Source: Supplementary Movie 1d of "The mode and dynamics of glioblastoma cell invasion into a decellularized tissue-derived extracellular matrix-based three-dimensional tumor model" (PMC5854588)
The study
The authors make a hydrogel from decellularized brain tissue of glioblastoma patients (pdECM), embed patient-derived glioblastoma cells grown as tumorspheres, and compare how the cells behave there and in a plain collagen gel.

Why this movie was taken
It is part of the basic time-lapse description of untreated tumorspheres in the two gels. The file has no descriptive caption; from the text, this one is a tumorsphere in pdECM hydrogel (pdECM mixed 10:1 by volume with collagen solution). Single panel, greyscale, apparently transmitted light on an inverted confocal microscope, with no fluorescent marker. The dark round object at the centre of the first frame is the tumorsphere. The printed clock (apparently h:min:s) runs from 00:00:00 to 71:53:24, about 13 min per distinct frame. The scale bar has no printed length; the related paper figures use 100 µm, but this is not confirmed for the movie.

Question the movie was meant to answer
What do the tumorsphere and its cells do in this matrix over three days, and what shapes and movements do individual cells show?

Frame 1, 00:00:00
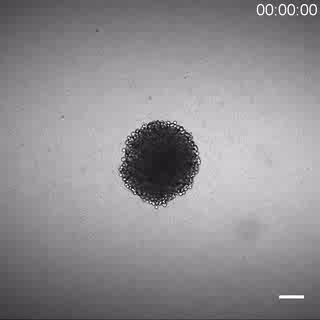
The glioblastoma cells begin as a compact, multicellular tumorsphere, held together mainly by cell–cell adhesion and surrounded by a gel of patient brain matrix mixed with a little collagen. Glioblastoma cells in brain typically invade by extending a protrusion, gripping matrix through receptors such as integrins and CD44, and pulling the cell body forward with actomyosin, often aided by proteases that widen the path. The gel supplies ligands, mechanical resistance and pores, so the experiment asks whether cells leave the sphere, whether they go singly or together, and what shapes they adopt.

At time zero invasion has not visibly started. The surface cells are round and refractile, packed like beads around the rim, and none shows a resolvable protrusion; this suggests they have not yet spread on the matrix, though fine filopodia would be missed at this resolution. The surrounding gel holds no recognisable migrating cells. The core transmits little light because many cell layers overlap, so its darkness is not evidence of death. The sphere spans roughly three scale-bar lengths, about 320 µm if the bar is 100 µm; in other spheroids of this size, inner cells can be short of oxygen and nutrients, but nothing here reports that.

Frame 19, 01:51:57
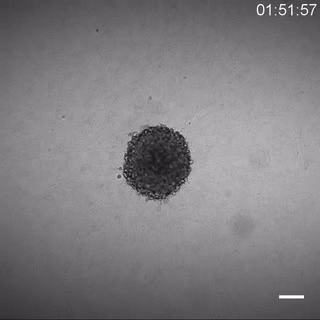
The tumorsphere tightens and begins to haul the surrounding matrix inward. Its diameter falls by about 14%, reaching a minimum near 01:12, then starts to recover as its rim engages the gel. Meanwhile the fine texture of the gel shifts radially toward the sphere on all sides, fastest close to it, at very roughly 10–20 µm/h if the bar is 100 µm, and an out-of-focus mass embedded to the lower right drifts some 25 µm closer. The gel keeps moving in after 01:12, when the sphere no longer shrinks, so it is not simply following a collapsing mass; actomyosin traction by rim cells is the likeliest cause. In collagen, glioblastoma spheroids also draw matrix toward them before cells leave, explained there by surface tension, cell–matrix interaction and fluid flow [PMC11069407]. The core transmits more light even relative to the gel, so loss of fluid or thickness may add to the narrowing.

Rim cells lose their bright, beaded outline, and fine, short projections appear at the lower and upper-left margins, probably the first actin-driven probing of matrix. Small round bodies separate from the left side from about 01:12 but stay within tens of micrometres; without visible protrusions they could be shed cells or early escapees. Sustained invasion is not yet evident.

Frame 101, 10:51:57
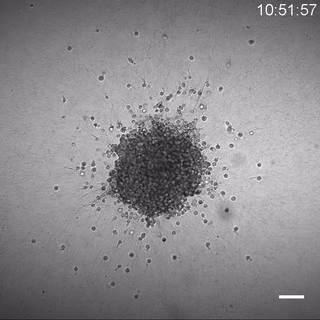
The tumorsphere has switched from probing to rapid, mainly single-cell invasion. Several cells, some with fine processes, are clear of the rim by 02:18, a loose ring of them by 02:44, and by 10:51 they surround the sphere on all sides. The farthest lie roughly 400–450 µm from its starting edge if the bar is 100 µm, implying tens of micrometres per hour, unless some entered from another focal plane. One reaches the lower field edge by about 08:40 and then apparently backs up some 80 µm, so movement is not strictly outward. Most have compact, round bodies and some carry one thin process, which fits probing or pulling through existing pores with little body spreading.

The sphere regains its starting width by about 03:50 and is about a third wider than at 01:51 by 10:51, even while losing cells. Division alone is unlikely to act this fast; loosening adhesions and flattening are more plausible, and the more evenly translucent core agrees.

The matrix keeps being drawn in: the out-of-focus mass to the lower right comes about 90 µm closer. Fine radial streaks near the sphere could therefore be fibres pulled taut, or long processes.

Roundness does not rule out invasion, so the early detached bodies may well have been escapees.

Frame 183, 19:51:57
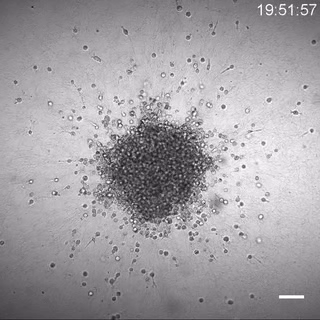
The tumorsphere keeps feeding single cells into the matrix while its outer layers loosen. Cells outside have roughly doubled since 10:51, densest near the rim and sparser outward, and several now lie at the field edge, so the farthest invasion can no longer be measured. The dense mass widens only about 10%, far slower than before. Its rim frays into loose clumps of round, refractile cells, as expected if cell–cell adhesion weakens before each cell leaves. Refractility could also reflect cells out of focus or rounding for division; no division is resolved.

More invaders now carry long, thin processes. Some point outward, like leading protrusions searching for grip; others point back toward the sphere, like trailing tails or cells reversing. Bodies mostly stay compact, so cells probably extend a process, then pull the body along.

Radial streaks at the lower-left rim thin out from about 17:00 and are mostly gone by 19:51. Long processes would do this, but so would matrix fibres that slacken when cells release them; the out-of-focus mass to the lower right has moved another 40–50 µm inward, so traction on the matrix continues.

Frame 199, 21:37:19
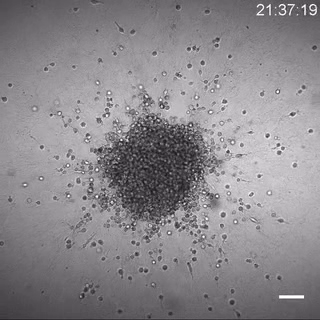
Invasion continues at a roughly steady state: the dense mass keeps nearly the same width over these 105 minutes, while the cells around it are extensively rearranged. Its rim stays frayed, with loose round cells especially plentiful at the lower right, so cells are probably still detaching there. Net outflow cannot be counted, because many cells move too far between frames to be followed with confidence.

Motility is uneven. Several cells at the far right and left edges barely shift while neighbours come and go, which suggests that individual cells alternate between pausing and moving, or that some are less motile. Most remain compact, but a few are now spindle-shaped along their processes, notably below and to the lower left of the sphere, as expected when a cell stretches through a narrow path.

Small groups and pairs also lie well out in the gel; they could share a track, have met by chance or have divided, since no division is resolved.

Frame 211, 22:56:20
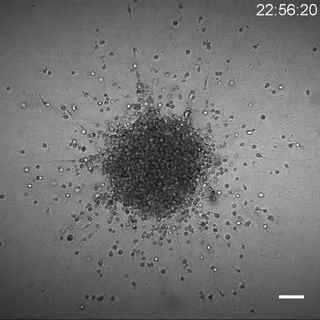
The tumorsphere keeps releasing cells at little visible cost to itself: the dense mass stays about the same width while the cells around it are again widely redistributed. What becomes clearer is organisation along radial paths. At the upper rim, where loose cells sat as a clump, a narrow, tapering file now points outward along a thin straight streak, visible from about 22:30, with compact bodies in line with it. A finer streak extends from the left rim.

Cells may be following one another, because a leader that opens or aligns matrix leaves an easier track. The streaks could equally be long cell processes or fibres pulled taut, as the long inward drift of the matrix would predict.

Most invaders remain compact, with a minority spindle-shaped. The small group far below and left of the sphere loosens from a clump into a row, which argues against strong cohesion there. A cell at the upper-right edge hardly moves, so motility remains uneven.

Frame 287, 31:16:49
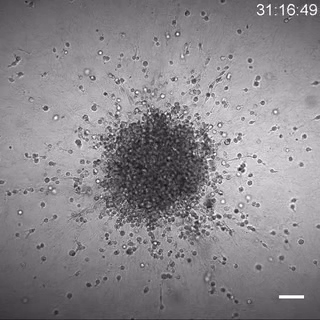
The tumorsphere sustains invasion for another eight hours without visibly depleting itself: the dense mass becomes slightly wider, by about 5%, while its edge grows more ragged, especially at the lower right, where a loose tongue of round cells reaches outward. Further loosening could hide cell loss, and proliferation probably replaces some leavers, though no division is resolved.

The radial paths prove temporary. The file at the upper rim is no longer recognisable by about 25:47, while cells later line up elsewhere: a row far to the left, a string along a thin line to the right, and a short row at the far lower right. Cells therefore probably share tracks briefly, without forming lasting cohesive strands, although some alignments could be chance.

Shapes and directions are also more varied. Most invaders remain compact, but one far below comes in from the field edge and moves about 50 µm toward the sphere in the last hour (if the bar is 100 µm), with a long, straight process pointing the same way. The process therefore leads and the body follows, so some cells migrate back toward their source. One at the lower left is branched, as if probing several directions before committing to a path.

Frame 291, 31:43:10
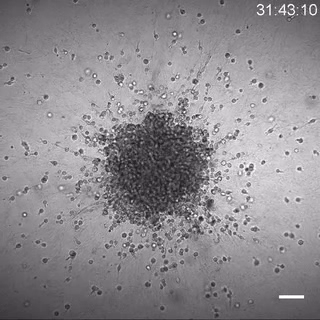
Individual cells are turning their protrusions over within minutes, faster than the invasion front changes. The cell far below the sphere, which had been advancing inward behind its long process, loses that process by 31:30 and its body stops, staying almost in place through 31:43. This fits withdrawal of a leading protrusion and a pause, though the process may have left the focal plane. The branched cell at the lower left also disappears from its place, while the rounded neighbour beside it barely shifts, so motile and pausing cells sit side by side.

Paths change just as quickly. The string along the line to the right disperses, while a new radial file forms at the right upper rim. At the upper right, elongated cells disperse but thin radial streaks remain, and similar streaks persist at the lower left, which makes lasting matrix tracks somewhat likelier, though long processes remain possible.

The dense mass keeps its width. Its lower-right tongue thins and a gap opens beneath the rim, probably as loose cells move away, though focus may contribute.

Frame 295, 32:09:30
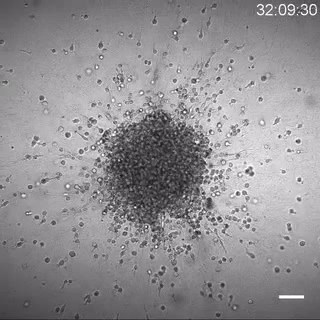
Invading cells keep swapping places and shapes while the tumorsphere holds its width, so its outflow is still not visibly depleting it. Beyond the lower-right rim, a long, thin, roughly radial process becomes prominent by 32:09, probably a cell stretching through a narrow path. The right-upper file is still present at 31:56 but then loses its inner part, leaving a loose group farther out, so this line lasted well under an hour.

The upper-left clump opens up slightly, but its cells stay next to one another, and the tight group off the right flank rearranges without leaving its place, so small groups of invaders can hold contact for at least tens of minutes. At the lower left, a rounded cell's outward process lengthens by 31:56; by 32:09 the body is bare and a spindle-shaped cell lies just outward. The process may have retracted as another cell arrived, or it may itself have been a second cell leaving.

Upper-right streaks persist while cells around them change, but the lower-left ones fade, which weakens my case for lasting tracks there.

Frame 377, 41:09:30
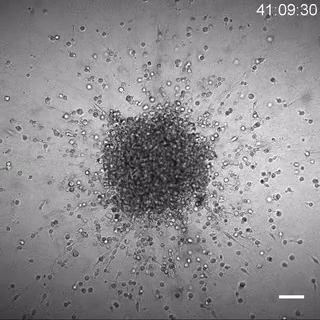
The tumorsphere keeps supplying invaders for nine more hours without visibly shrinking, and the surrounding gel becomes more evenly populated, most clearly below the sphere. Dispersal outward, new escape and division of invaders could all contribute; no division is resolved. A mass that keeps its width may still be losing cells from its depth or replacing them by proliferation.

Exit sites remain local and changeable. At the upper-left rim, elongated cells or processes radiate outward by 36:46 and are still there at 39:37; by 41:09 a thin streak remains, with round cells bunched at its base, as if queuing at an opened path. A strand from the lower rim is prominent at 38:05 but soon loosens into separate cells.

The upper-left path lasts over four hours, and a faint radial streak above the sphere persists while cells around it change. My description of radial paths as temporary was therefore too general: some probably are lasting matrix tracks. Most invaders remain compact, with spindle-shaped cells aligned radially below left and right.

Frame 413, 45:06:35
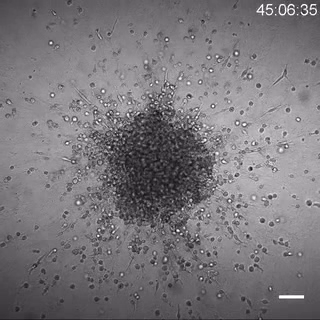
The tumorsphere now loosens unevenly. Its upper-left flank, fairly sharply bounded at 41:09, frays from about 43:08 into a broad fringe of round cells, while the right edge stays much tighter. Weakened cell-cell adhesion there probably releases cells faster than they disperse, so they pile up outside. The dense mass keeps roughly its overall width, though some cells could simply have come into focus.

At the upper rim, cells gather from about 42:28 into a tapering tongue, still present at 45:06. It points roughly along the faint streak seen earlier above the sphere, which modestly supports cells using an existing matrix track. Below right, in contrast, a clump that becomes prominent by 44:27 has largely loosened by 45:06.

More distant invaders are clearly elongated. At the upper right, a spindle advances about 30 µm outward (if the bar is 100 µm) until 44:13, then halts and becomes a branched figure with three thin processes that stays nearly in place from 44:27, probably testing several grips before moving again. Compact cells still predominate.

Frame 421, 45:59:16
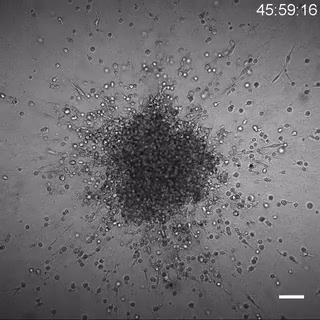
The tumorsphere's loosening now spreads to its right edge. That edge was fairly tight at 45:06, but by 45:59 it carries a ragged fringe of cells, while the upper-left flank stays frayed. A notch opens at the lower-right rim by 45:32 and persists, with loose cells outside it, probably as neighbours detach unevenly. The upper tongue becomes a broader, darker cone, which suggests more cells are feeding into that exit. Overall width still changes little.

The branched cell at the upper right extends outward: its upper body shifts roughly 60 µm, if the bar is 100 µm. Its lower arm thickens into a spindle, and its third arm ends at a round cell. My reading of one cell testing three grips may therefore be wrong; several cells could meet at a branching track. Nearby elongated cells also line up radially.

At the lower left, a compact cell now has a long, thin process pointing toward the sphere. Its body edges about 10 µm the same way between 45:46 and 45:59, so the process may well lead, drawing the cell inward, rather than trail as a tail.

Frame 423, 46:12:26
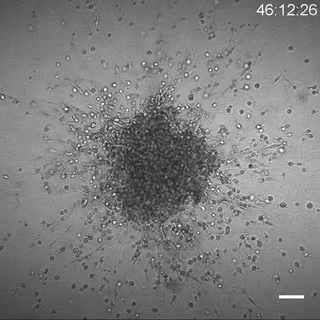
The tumorsphere's rim cells stretch into the matrix within this single 13-minute step. A forked, thin projection appears at the upper-right rim, refractile cells at the upper-left rim become elongated, and scattered round cells beyond the lower-right rim give way to roughly radial streaks. Actin-driven protrusion followed by body elongation can work this fast, although a slight focus change could reveal processes already there. The upper cone keeps its extent; its paler look comes from a brightness step over the whole image, so the inference that cells are feeding that exit stands. The lower-right notch and overall width persist.

At the upper right, the branched figure comes apart. Its outer body is gone, leaving a spindle and a round cell with a thin process, while another round cell now lies near the former outer tip, perhaps the same cell after rounding. This supports several cells meeting rather than one testing three grips.

At the lower left, a long radial spindle or short file forms. The neighbouring cell keeps its sphere-pointing process and its outer end moves slightly farther inward, again as if it were being drawn toward the sphere.

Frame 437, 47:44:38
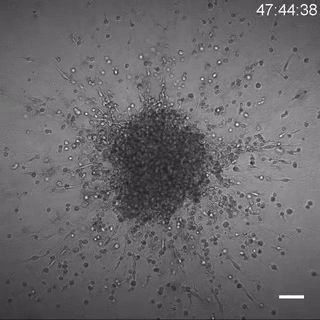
The tumorsphere shifts its most active exit from the upper rim to the right. The upper cone loses its dark bulk between about 46:25 and 47:18, leaving thin projections, while loose cells build up outside the right edge from 46:51 and taper into a radial line that meets a spindle-shaped pair farther out. That pair barely moves throughout, so the cells behind it are probably collecting along an existing track rather than being led outward by it; traction could also have tightened fibres there. The dense mass narrows slightly at this edge, as expected if cells are peeling off, though one small change cannot establish depletion.

In contrast, a spindle beyond the upper-left rim, if it is the same cell throughout, advances steadily outward by about 70 µm (if the bar is 100 µm), or 40–50 µm/h. It stays elongated throughout, so the extend-then-pull cycle I proposed need not include rounding up. The forked projection at the upper-right rim does not last, which fits transient probing or a focus change.

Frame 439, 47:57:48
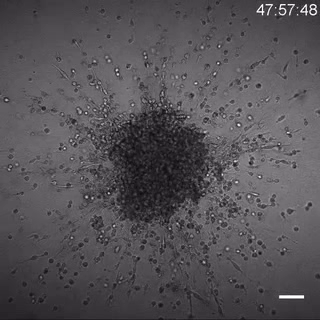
The tumorsphere holds its width and its ragged lower-right outline over this 13-minute step, while invaders outside it change shape quickly. The clearest case is at the upper right, where loosely scattered compact cells give way to a narrow, radial line of elongated bodies. They probably stretched along a shared path, though other cells may have moved in or come into focus.

At the right exit, fine radial streaks fan out between the loose cells, while the spindle-shaped pair farther out still barely moves. This fits processes extending along fibres under traction, and again argues against that pair leading the cells behind it.

Cells can also regroup: below the left rim, loose round cells now form a tight rosette, so weak cohesion probably does not preclude brief cell–cell contact.

The upper-left spindle moves little, but one step at its earlier speed would be only about 10 µm, so a pause cannot be claimed. The core's darkening follows dimmer illumination everywhere.

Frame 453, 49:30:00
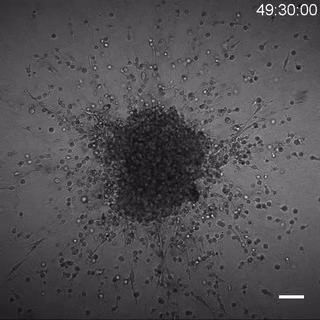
The tumorsphere now sheds cells through two broad exits while the upper rim between them rounds off. By 49:03 its upper-left flank forms a loose shoulder set off by a notch, with thin, elongated cells or processes running outward in line from it, so the shift to the right exit I described was not exclusive. On the right, loose cells crowd into a wedge against the rim by 48:37, and long spindles fan outward from it by 49:30. The spindle-shaped pair that had stayed put there is no longer recognisable, yet cells keep gathering, which fits use of shared tracks without fixed leaders.

The compact dark patch at the lower-right notch is probably not a lobe of cells. It lies where the out-of-focus mass embedded in the gel has been arriving since the first frame, so it more likely records matrix dragged up against the rim by traction than strong local adhesion. Overall width changes little, so depletion is still not evident.

The rosette below the left rim disperses by 48:37, supporting brief contact rather than lasting cohesion. A spindle at the far upper right hardly moves, and the one beyond the upper-left rim, if still the same cell, creeps outward at only about 20–25 µm/h, half its earlier speed. Long radial spindles become prominent at the lower left.

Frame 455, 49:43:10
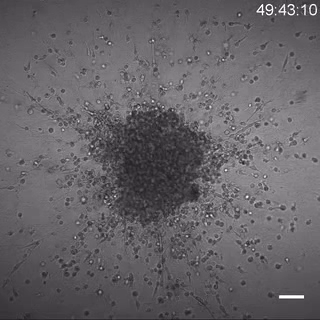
The tumorsphere keeps its width and two-exit layout over this 13-minute step, while its surface cells rearrange. Small refractile cells now stud the upper rim, and the right wedge becomes a more diffuse crowd, probably as contacts loosen, though a slight focus change could contribute. The dark, gel-borne mass stays lodged at the lower-right notch. The paler core follows a brightness step over the whole image, so it does not show thinning.

Invaders remodel their processes independently. Well below the sphere, a round cell stays in place but loses the long strand that joined it to a spindle-shaped cell on its sphere side. That neighbour keeps its body but loses its long processes, so the strand was probably the neighbour's protrusion, now withdrawn, rather than the round cell's tail. At the far lower right, another compact cell now carries a sphere-pointing process, its own or that of a neighbour stretched alongside. The long lower-left spindles shift outward, whereas the far upper-right one hardly moves.

The long spindles or streaks beyond the right exit persist while nearby round cells redistribute, which fits shared tracks. A loose cluster at the upper right separates as round cells gather below the sphere, again suggesting brief contacts.

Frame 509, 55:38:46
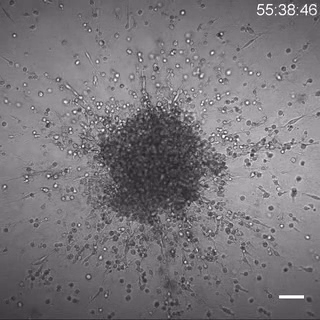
The tumorsphere's exits are remodelled while the crowd of invaders around it stops growing noticeably: the number of cells in the visible gel, which had climbed steadily, is about level with that at 49:30. Release may have slowed, or arrivals may be balanced by cells leaving the field or focal plane; the dense mass itself shows no net loss. The right crowd is broad and loose until about 51:41, then narrows; a compact lobe is clear there by 54:46 and remains joined to the rim at 55:38, with a file of mostly compact cells running outward beyond it. Cells probably funnel into a shared track and keep some mutual adhesion near the rim, becoming more separate farther out. My emphasis on loosening was therefore too one-sided.

The gel-borne dark mass at the lower right blends into the margin by 51:41 and later becomes indistinct, as expected if traction has drawn it against or over the rim. The upper-left shoulder also loses its separating notch, as nearby cells disperse or the dense mass spreads into it.

By 54:46 a straight radial spindle or short file rises from the upper rim, still recognisable at 55:38; elongated cells also point outward at the upper left. Bright round cells above the sphere may simply lie at another depth, so they do not establish rounding for division.

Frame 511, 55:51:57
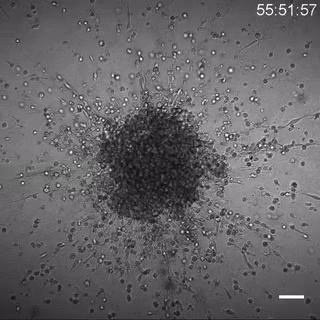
The tumorsphere holds its width over this 13-minute step, and the right lobe stays joined to the rim, so the local cohesion noted there persists. The darker core follows a brightness step over the whole image.

Invaders change shape much faster than the mass. At the upper left, elongated cells now form a more continuous radial line reaching almost to the rim, probably because cells are stretching along a shared track. The spindle or short file above the upper rim looks shorter and partly broken, so that alignment is less stable.

Beyond the right flank, a spindle becomes longer and thinner, its outer process reaching a round cell near the field edge. At the upper right, a thick spindle thins while a round body appears near its outer end. One of the round cells that lay just beyond that end has probably moved onto it, so two cells meeting on one path is likelier than the spindle's own body sliding forward. At the lower right, a round cell that barely moves now has a long sphere-pointing process, its own or a stretched neighbour's.

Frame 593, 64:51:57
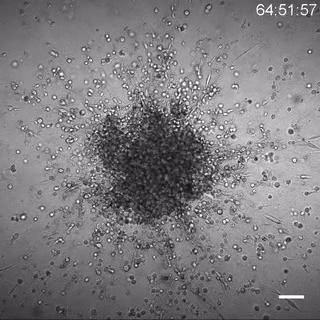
The tumorsphere remodels from a rounded mass into a lobed one, while its overall width grows only slightly. Its upper-left flank bulges by 58:43 and broadens into a paler, loose lobe by 60:28; by 64:51 a deep notch separates it from the upper rim. Adhesion probably weakens unevenly, so cells spread outward in one sector while neighbouring sectors hold together or lose cells.

The right lobe narrows to a point by 60:28, with a thin process at its tip, then shortens and becomes an indistinct crowd by 64:51. The cohesion I noted there was therefore temporary, and no large group visibly breaks away.

Round cells crowd the upper-right rim, with spindles pointing outward among them, and the gel above the sphere becomes more populated, so escape probably continues there; cell numbers near the upper corners change little. At the far upper right, a thin straight line lies almost where a spindle lay nine hours earlier. The line remains in place in between while the cell bodies against it change, so a lasting track through the matrix is likelier than one stalled cell. Out-of-focus masses in the gel still creep slowly toward the sphere, so cells probably keep such tracks under tension.

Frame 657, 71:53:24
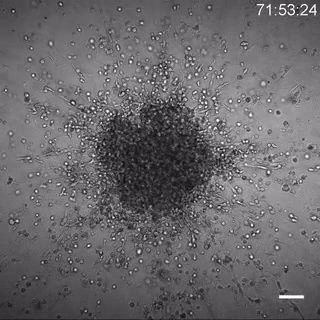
The tumorsphere's lobes prove reversible, so I overstated a lasting change from rounded to lobed. The deep notch beside the upper-left lobe fills with cells by about 67:03 and is hard to see at 68:22; a shallower notch returns by 69:41 and persists. Neighbouring sectors probably loosen and re-pack as cells arrive, leave or change depth. The lower-left margin recedes by roughly 20 µm (if the bar is 100 µm) into a loose fringe, as expected if cells peel away, while the upper and right margins advance, so overall width barely changes.

Exits recur in familiar sectors. On the right, the indistinct crowd becomes a tapering wedge again by 71:53, with long processes extending outward beyond it. Cells also line up above the upper rim, most clearly at 70:34. This fits reuse of opened matrix, with changing cells. At the far upper right a faint line still lies close to the earlier one, with different bodies against it along the way, which again favours a lasting track over a stalled cell.

After three days, invaders remain mostly compact single cells with a spindle-shaped minority, and a dense source persists. Proliferation may replenish it, but no division is resolved.

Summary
Glioblastoma cells leave a cohesive tumorsphere when matrix grip and traction outcompete cell–cell adhesion; in brain tissue this involves integrins, CD44 and myosin motors [PMC11082118], none of which is labelled here. The compact sphere first narrowed by about 14%, reaching its minimum near 01:12, while the gel around it began to move inward on all sides. Single cells were clear of the rim by 02:18, formed a loose ring by 02:44 and surrounded it widely by 10:51. The sphere regained its starting width by 03:50 and was about 40% wider than its minimum by 10:51, probably by loosening and flattening. The lower field edge was first reached at about 08:40. From 19:51 the dense mass widened only slowly, by about 13% over two days, while its rim kept supplying invaders; their visible number climbed until about 49 h and rose little afterwards. Exits shifted: an upper tongue at 45:06, upper-left and right exits at 49:30, a joined right lobe at 54:46–55:51, then a right wedge again at 71:53. Lobes and clumps formed and dissolved, so cohesion was local and reversible. Out-of-focus masses embedded in the gel kept drifting toward the sphere, so the matrix was under traction for most of the movie.

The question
The movie answers this partly. It shows clearly that the tumorsphere compacts and pulls on its matrix (01:51), then invades in all directions, mainly as single cells (10:51, 22:56), and persists as a source through 71:53. Most invaders look compact and round, often with one thin process; a minority are spindle-shaped, and a few figures look branched (31:16, 45:06), although the latter separated into several cells. Cells pause, move, and gain or lose processes within about 13 minutes (46:12, 49:43). The process can lead: one cell moved about 50 µm back toward the sphere behind its process before halting (31:16–31:43), so travel is not only outward, and a close-up companion movie (1e) likewise shows round bodies advancing behind a long thin process. One probable track gave 40–50 µm/h around 46:12–47:44, if the bar is 100 µm. Typical speeds, full shape cycles and divisions remain unresolved. A companion tumorsphere (movie 1a, gel not stated in its file) narrowed by only about 3% and released its first few cells several hours later, but one movie of each cannot establish a matrix-specific effect.

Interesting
1. The sphere compacts and hauls matrix inward before and during invasion. The gel keeps moving in after the sphere has begun to re-expand, which favours active traction over passive shrinkage. The inward movement is clear, its cause is inferred; glioblastoma spheroids in collagen also draw matrix in before cells leave [PMC11069407]. Blebbistatin, osmotic controls and embedded beads would separate traction, surface tension and fluid loss.

2. The dense mass does not shrink in width, and even widens slightly, over two days of releasing cells. Proliferation may balance escape, or flattening may hide loss of depth. I am confident of the width, not of cell number; the levelling of invader numbers after about 49 h could mean slower release or loss from the field. Nuclear-labelled light-sheet imaging with EdU, plus a proliferation block, would test this.

3. Exits recur in familiar sectors, and some radial streaks outlast the cells around them (upper left, 36:46–41:09; far upper right, 55:38–64:51). Early cells may open or align matrix that followers reuse, and sustained inward pull would keep fibres taut and radial. My confidence is moderate for recurrence and low to moderate for mechanism, because streaks could be cell processes. Reflectance or second-harmonic imaging of fibres with membrane-labelled cells, protease inhibition, and laser removal of leading cells would show whether tracks persist and guide followers.

